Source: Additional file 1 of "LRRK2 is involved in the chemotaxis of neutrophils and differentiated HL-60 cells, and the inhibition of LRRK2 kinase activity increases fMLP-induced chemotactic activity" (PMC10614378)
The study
The authors compare bone marrow neutrophils from wild-type and Lrrk2 knockout mice, and also use neutrophil-like differentiated HL-60 cells, to test whether LRRK2 has a role in chemotaxis, the directed movement of cells in response to a chemical signal.

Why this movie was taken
It is part of the two-dimensional chemotaxis assay. Neutrophils attached to a coverslip are placed over a Dunn chamber whose outer well contains 10 µM of the bacterial-type peptide fMLP, plus diluted gelatin. By file order these should be the wild-type cells; no label in the frames confirms the genotype. Single panel, inverted microscope, no fluorescent marker described. Coloured dots and lines are tracking overlays, one per followed cell; the colours only tell tracks apart. Only some cells are tracked. Images were taken every 15 s for 20 min, which fits the 80 frames. No clock or scale bar is visible in the frames supplied.

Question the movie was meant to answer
How do individual neutrophils move when exposed to fMLP, in speed and in direction?

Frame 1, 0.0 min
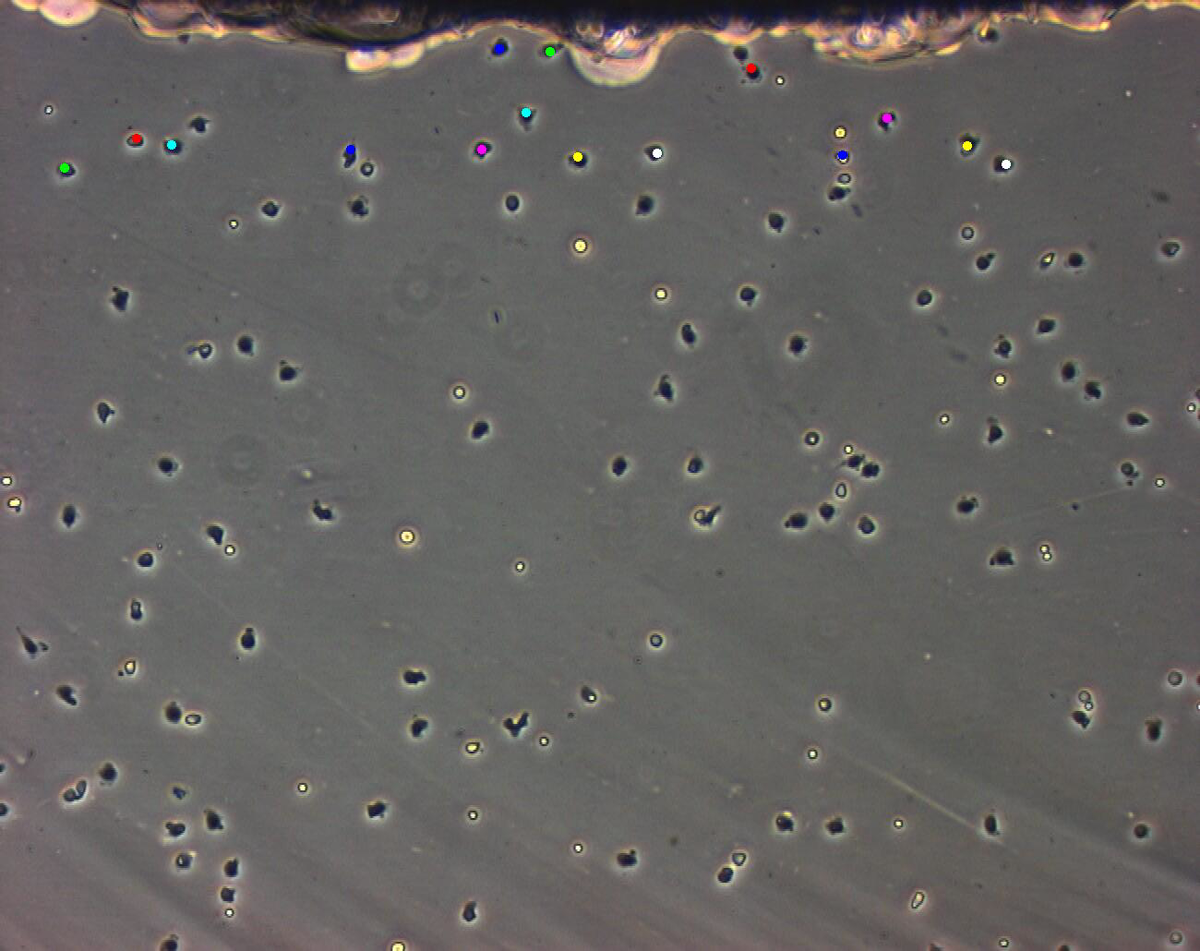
These are probably wild-type mouse bone marrow neutrophils, crawling cells that find bacteria by sensing formylated peptides such as fMLP. From other work, fMLP binds formyl peptide receptors, and Gi signalling through Gβγ activates PI3K and Rac, so branched actin pushes out a leading edge while RhoA and myosin II contract the rear. A neutrophil compares receptor occupancy across its body, so a gradient diffusing from the outer well should bias where that front forms. The assay separates how fast cells crawl from how well they steer, giving a baseline for asking whether LRRK2, a kinase known to phosphorylate Rab GTPases, contributes to either.

At the start, the neutrophils are adherent and well dispersed, so most can respond without touching neighbours. Many are compact, dark cells with a small bump or ruffle, while a few are elongated or forked, suggesting that some have already begun to polarise; their protrusions share no obvious direction. The small, round, bright-centred bodies are probably poorly attached or dying cells, or contaminating red cells. The followed cells lie mostly near the irregular border, probably a chamber edge, but this frame does not establish which side is the fMLP source. No tracks exist yet, so motility remains untested.

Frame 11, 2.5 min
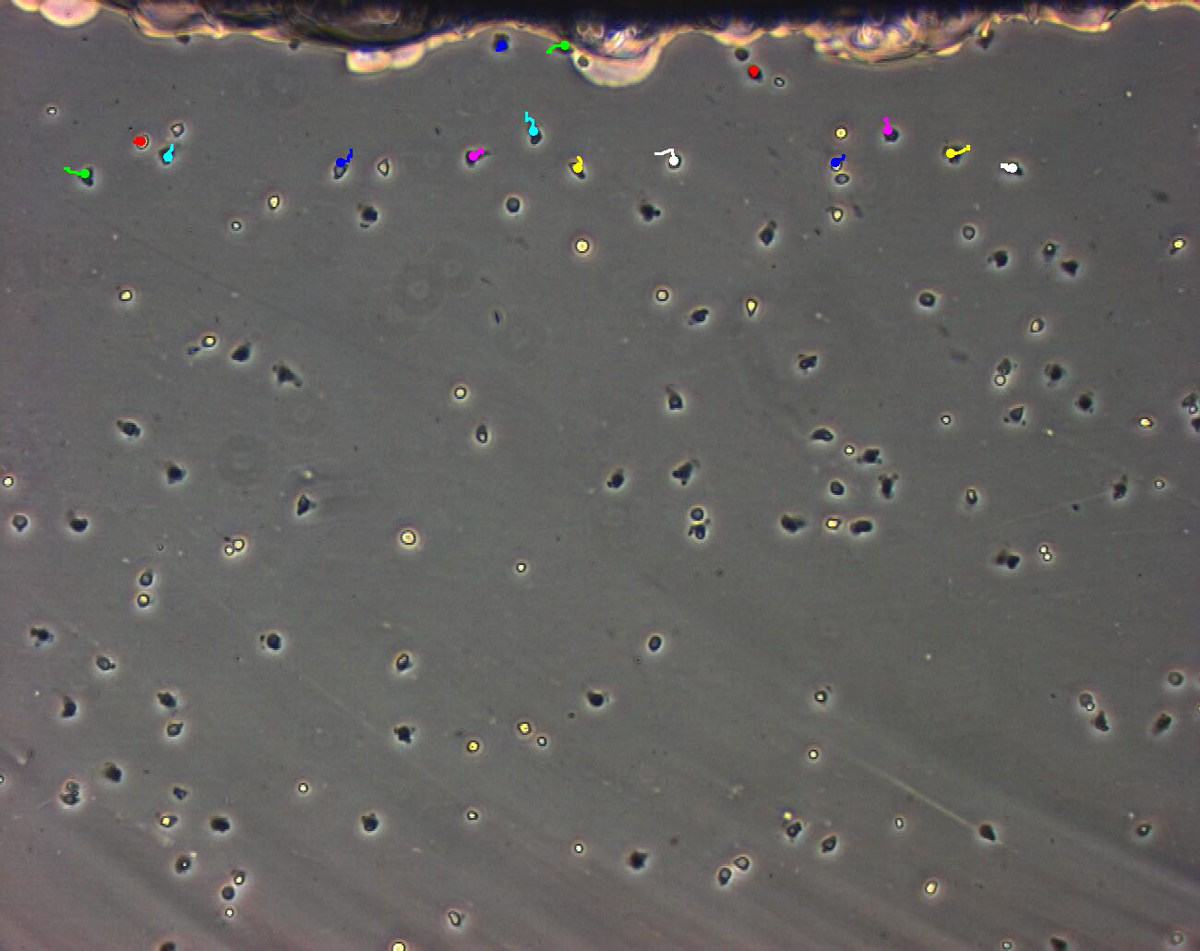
The neutrophils are now crawling, and they repeatedly spread and round up, as expected when protrusion at the front must be coupled to adhesion and contraction at the rear. Most tracked cells have moved about one body length or less. Paths bend or turn sideways, and a few cells hardly move, so polarity is probably still unstable. More tracks drift away from the border than toward it, but sideways movement is often as large and two cells right at the edge edged toward it. This hints at a bias without establishing chemotaxis.

Several dark, flattened cells become compact and bright within 15 to 60 s, and some flatten again. In unlabelled phase optics this suggests thicker, less spread bodies, probably from myosin-driven contraction or weakened integrin adhesion outpacing Rac-driven protrusion. My earlier reading of bright round bodies as dying cells or red cells was therefore too broad: some are neutrophils in a rounded phase, while others stay round and stationary.

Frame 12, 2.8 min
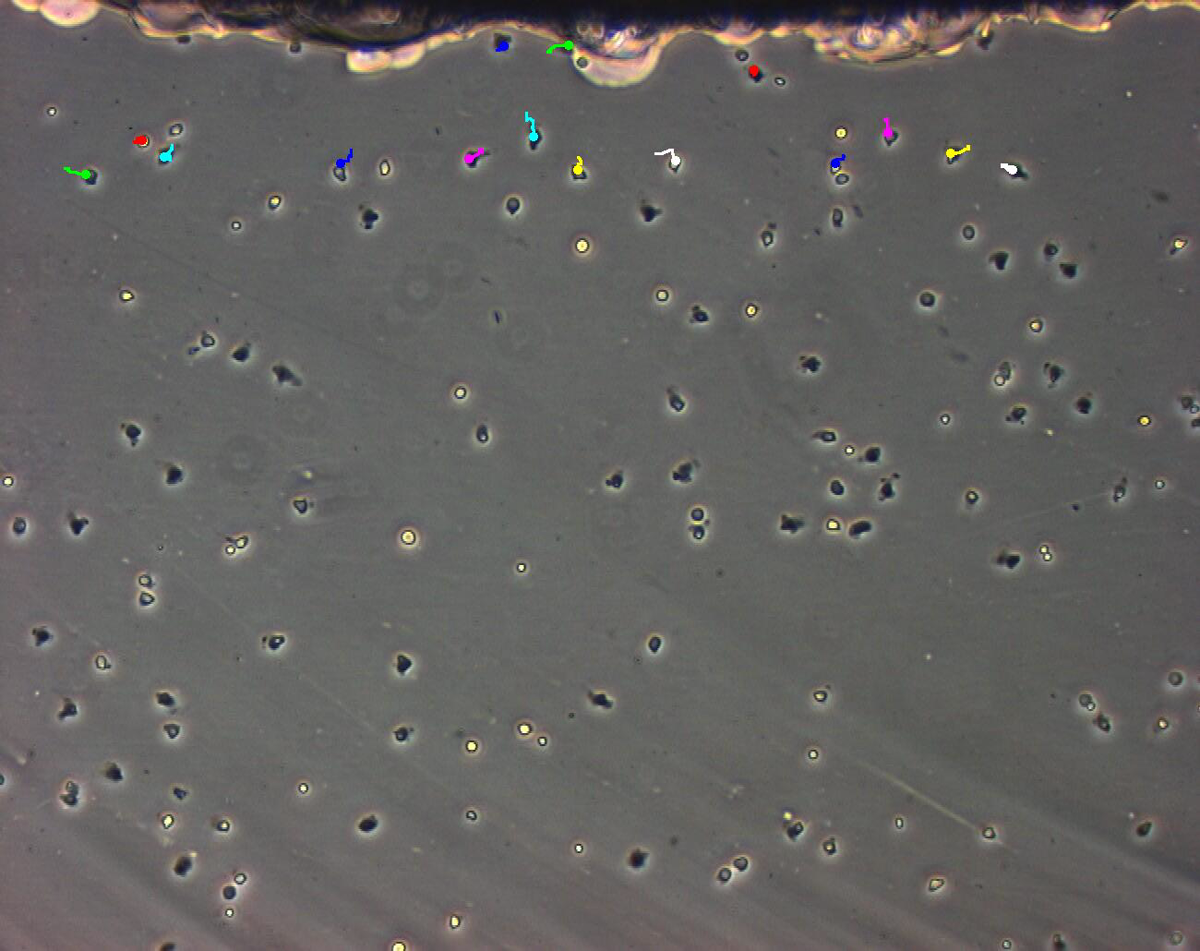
Over these 15 s, the neutrophils remodel their shape more than they travel, as if rebuilding fronts and footholds before committing to a path. Several dark, spread cells pull into compact bright bodies almost in place, while others do the reverse. In one touching pair, the rounder, brighter member darkens and becomes angular as its partner brightens. Neighbours changing in opposite ways argues against a focus shift and points to each cell's own balance of Rac-driven spreading, adhesion and myosin contraction.

One bright, round cell has lengthened and put out a process, so this state can be reversible. Another cell now carries several lobes, probably competing protrusions before one dominates.

Most tracks lengthen by only a fraction of a body length. Neutrophils in other assays crawl at roughly 10 µm/min, so even a motile cell would go only 2 to 3 µm in this time. These small steps, still in mixed directions, neither strengthen nor weaken the possible bias away from the border.

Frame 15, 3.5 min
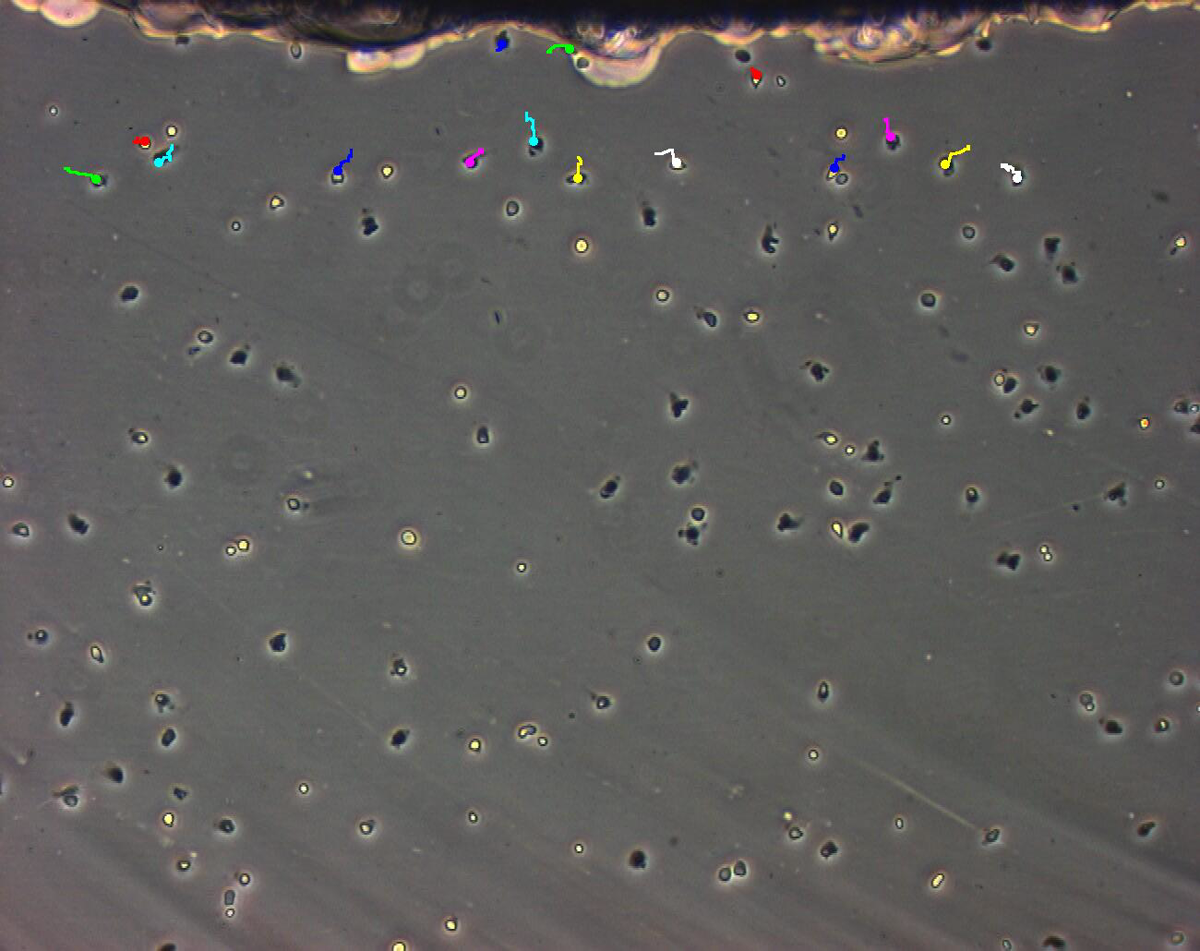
The neutrophils now turn more of their shape change into travel, and their steps begin to agree. Most tracked cells inch away from the border, the fastest by roughly half a body length or more in 45 s, while several barely move. Some untracked cells farther into the field shift the same way, but others go sideways or toward the border. Many round bodies keep their places, which argues against stage drift or bulk flow. This modestly strengthens the hint of directional bias, though the fMLP source side remains unproven.

One untracked cell moves away from a thin, beaded process at its rear, probably a tail whose adhesions release slowly as myosin pulls. Another darkens and slips around a stationary round neighbour, whereas an elongated cell broadens into several lobes, as if its front had split. Rounding and flattening continue in other cells, so protrusion and rear release are probably still poorly coordinated.

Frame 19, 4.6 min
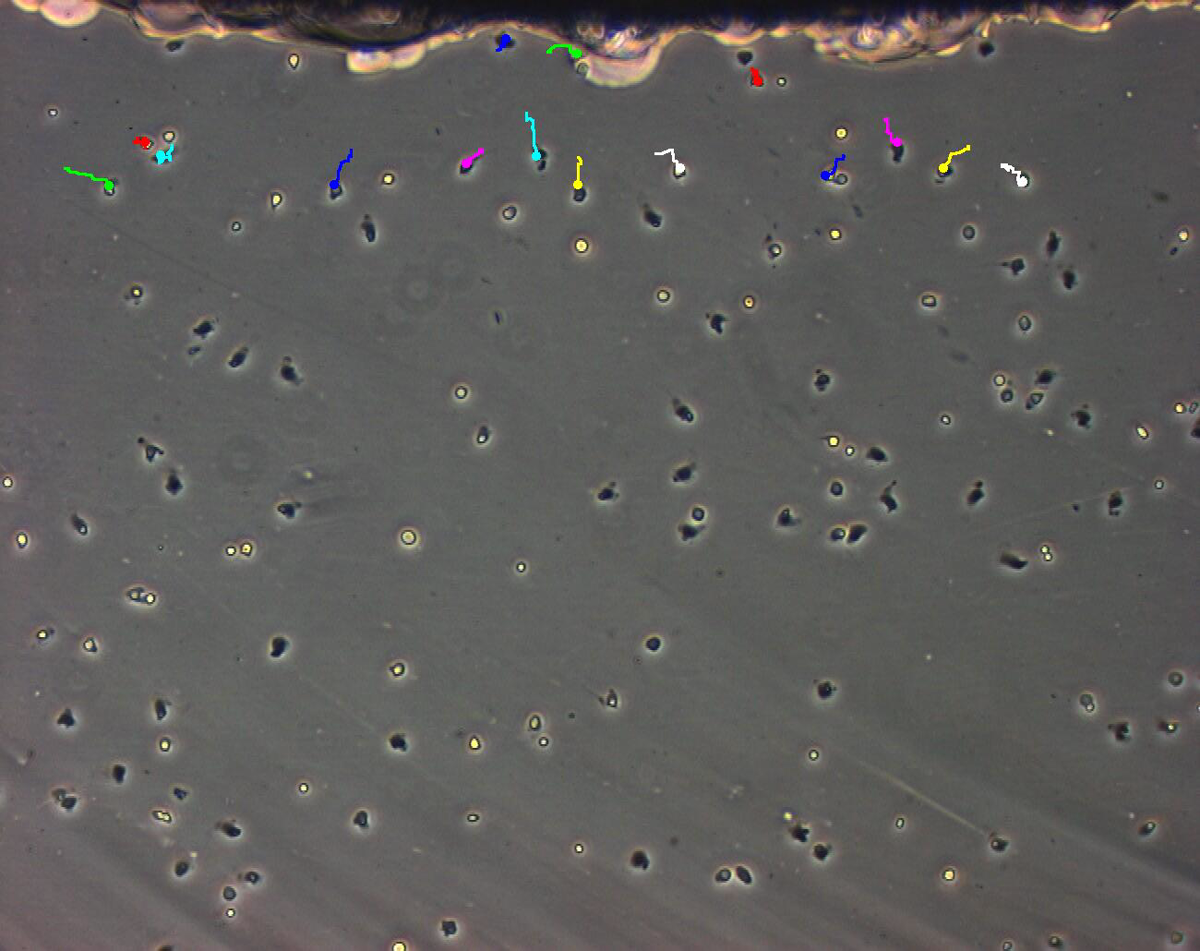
Some neutrophils are now holding a polarity long enough to gain ground, although reorganisation still dominates in others. Most tracked cells beyond the border zone add small steps away from it, the fastest covering about three quarters of a body length in roughly a minute, while a few barely move and the cells at the edge make no clear headway. Untracked cells also lean away from the border, but some go sideways or toward it, and stationary round cells again argue against drift. The bias is therefore persisting, though with the fMLP source unproven it is not yet chemotaxis.

One compact cell shows polarisation starting: it lengthens over about 45 s, leaving a dark knob toward the border as its body advances away and forks. The knob is probably an adherent rear, and the fork two competing Rac-driven fronts. Spreading can be abrupt, since another cell flattens within 15 s and stays flat, whereas a nearby spread cell rounds up over about 30 s, consistent with adhesion loss or myosin contraction.

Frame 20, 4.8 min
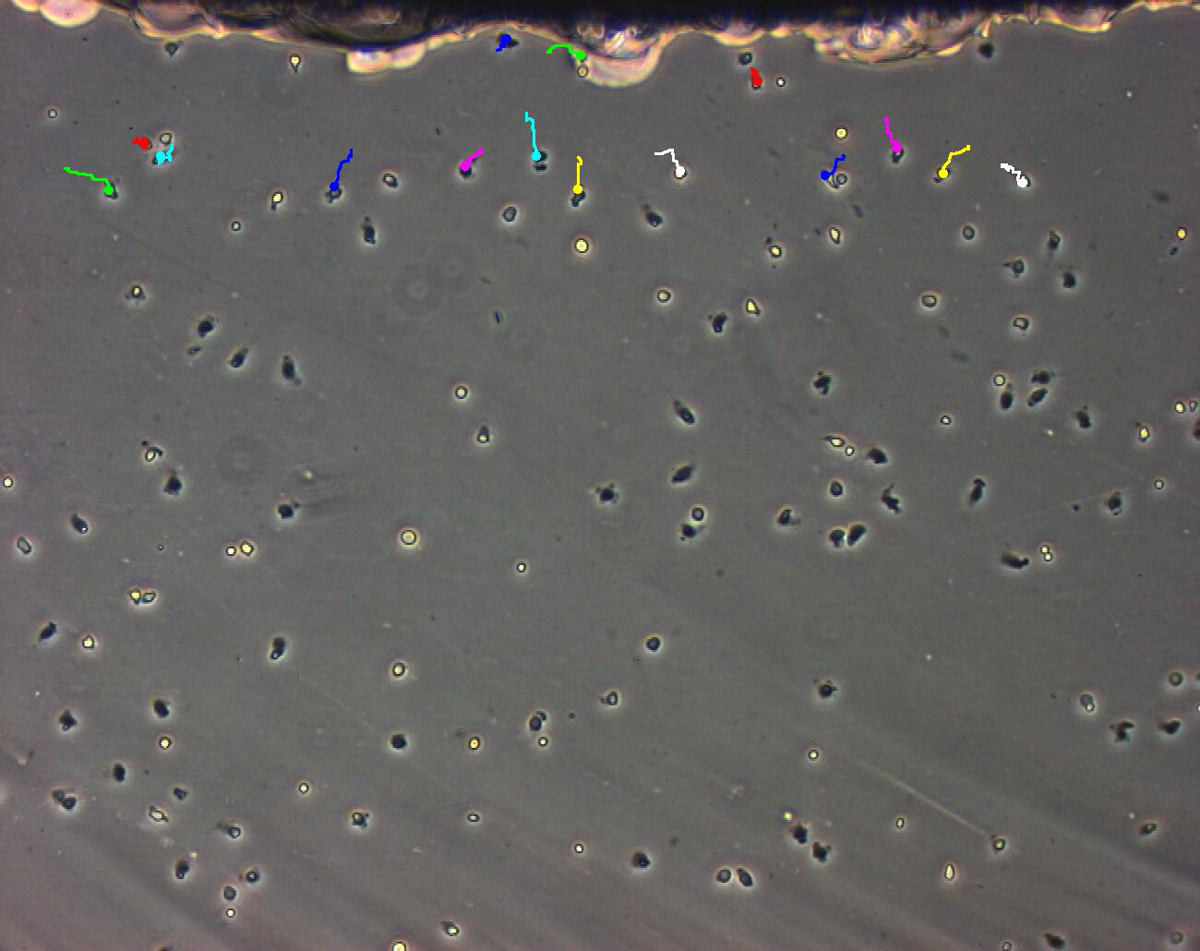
Over these 15 s, the neutrophils again mostly remodel, and spreading and rounding run side by side. Several compact, bright cells become dark, flattened or elongated almost in place, including one in a loose cluster and one beside an already spread partner. This is consistent with new adhesions letting actin-driven protrusion flatten the body. Elsewhere, a forked cell collapses into a compact bright one, so retraction continues too.

Three other bright cells turn from round to oval or triangular while staying bright, and another lengthens with a thin process at one end. They are probably beginning to polarise before they adhere broadly, which supports rounding as a reversible state.

One spread cell with a small dark knob facing the border now extends as a longer body with a broad lobe there. A border-facing knob is therefore not always a rear, so front and rear need travel to confirm them.

Many tracked cells advance away from the border by up to about a third of a body length; some barely move. The bias continues but is no stronger.

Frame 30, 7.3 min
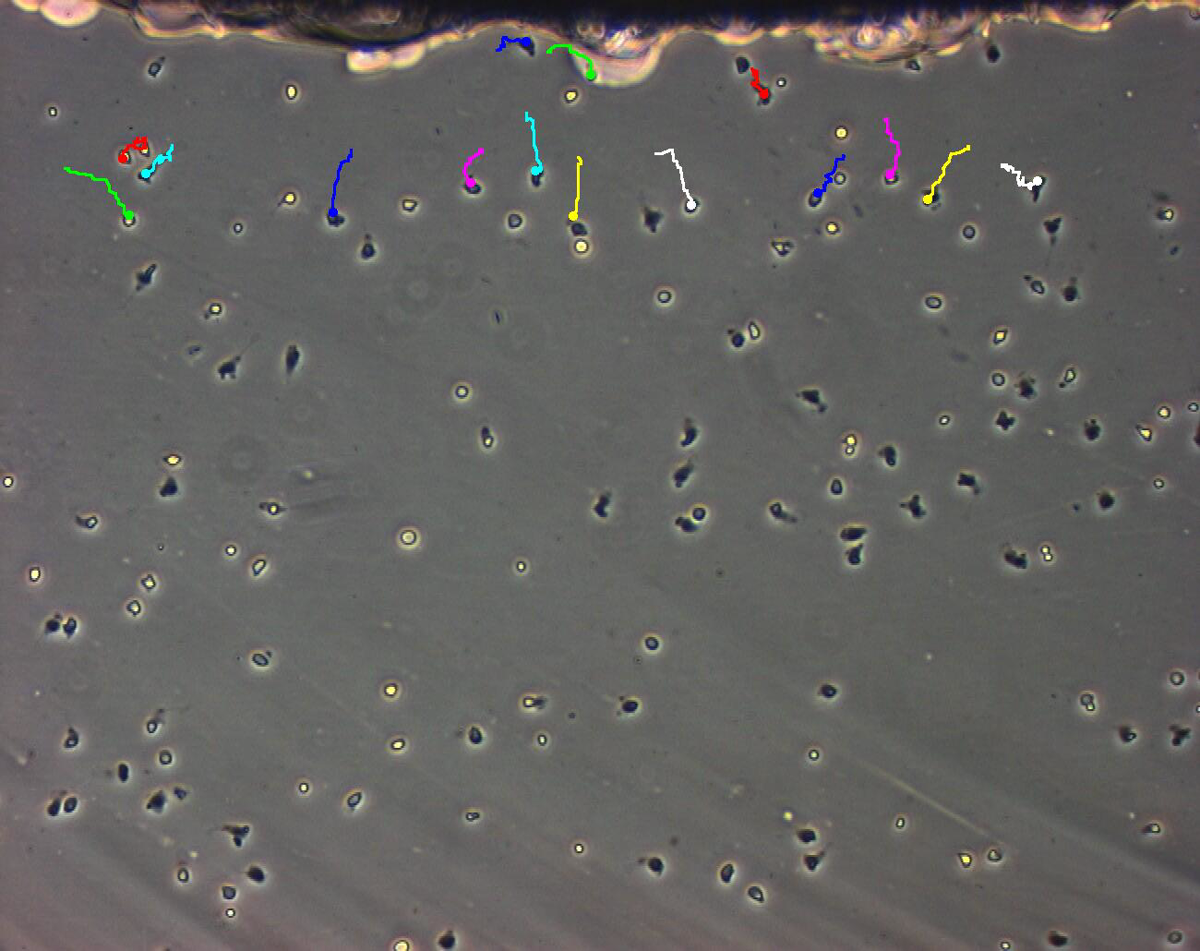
The neutrophils are now sustaining directed crawling: of the 15 tracked cells, 13 end farther from the border, most by about two thirds to one and a half body lengths. Two cells close to the edge, where progress had been poor, join in. One edge cell slides sideways, and another farther out zigzags with little net gain. Stationary round bodies keep their places, so drift cannot explain this. Such persistence suggests that each cell keeps rebuilding Rac-driven actin on the same side, as an external cue would favour, but the fMLP source is still unproven.

Untracked cells are less uniform. Some move away from the border, while two beyond the left-hand tracked cells edge toward it, so the tracked band may overstate the field's bias.

One cell moving away trails a thin process toward the border, probably a rear adhesion still holding as myosin pulls. Others still round up or flatten in place, so shape cycling accompanies travel rather than ending when travel begins.

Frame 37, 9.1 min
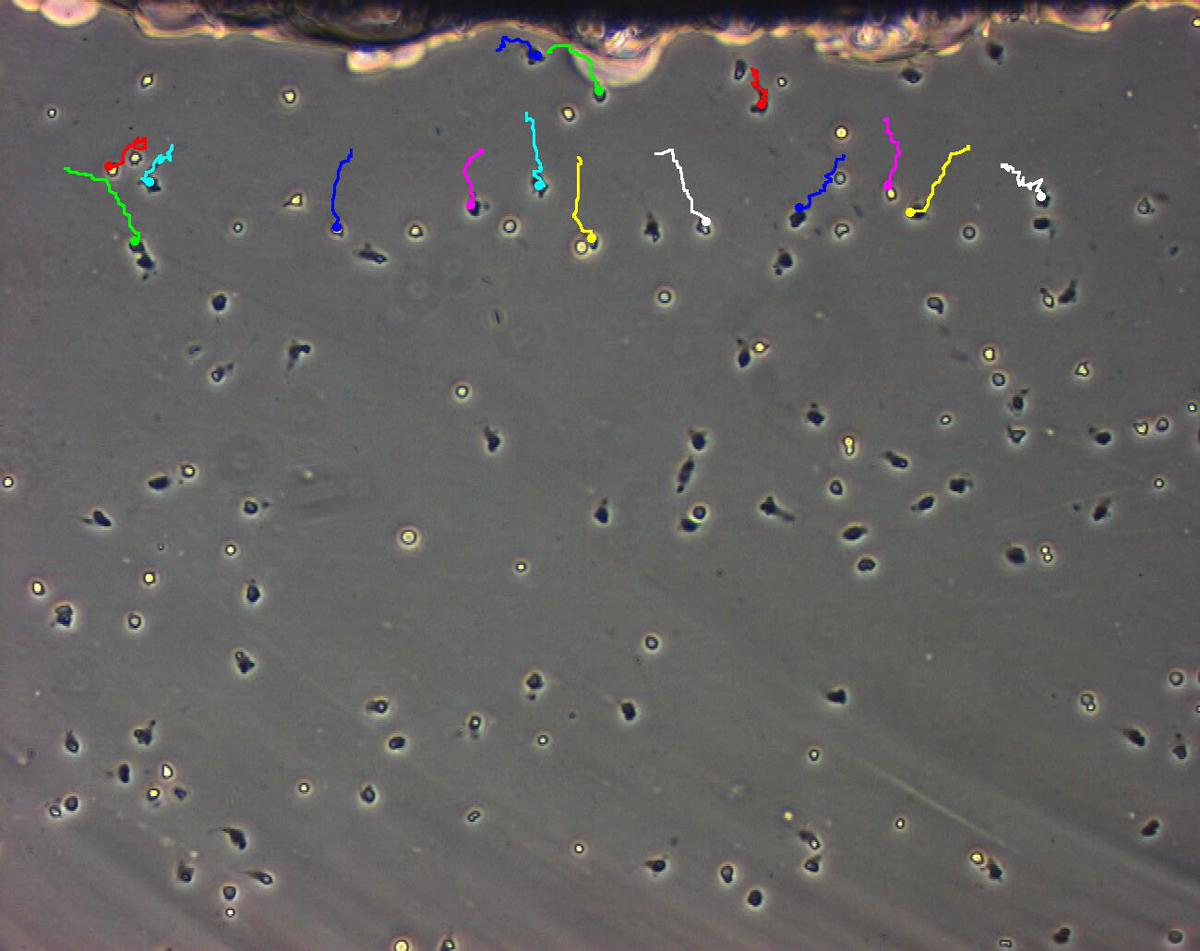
The neutrophils are keeping their direction while working around obstacles. All 15 tracked cells end farther from the border, mostly by about half to one body length in 1.8 min, including the edge cells. Agreement is therefore rising without a clear rise in speed, as expected if a cue biases where new fronts form. Stationary round cells again exclude drift, but the fMLP source side remains unproven.

One tracked cell reaches a round, immobile neighbour, sidesteps, then edges on past its side. Its Rac-driven front has probably re-formed laterally without losing its bias. Two touching untracked cells move away from the border together, though one turns bright and compact, so rounding need not stop displacement. By contrast, a tracked cell on the right that rounds up gains little.

Farther out, untracked cells remain mixed: one spreads and moves toward the border, while another lengthens and forks almost in place. Any shared cue therefore appears to steer them less consistently than the tracked band.

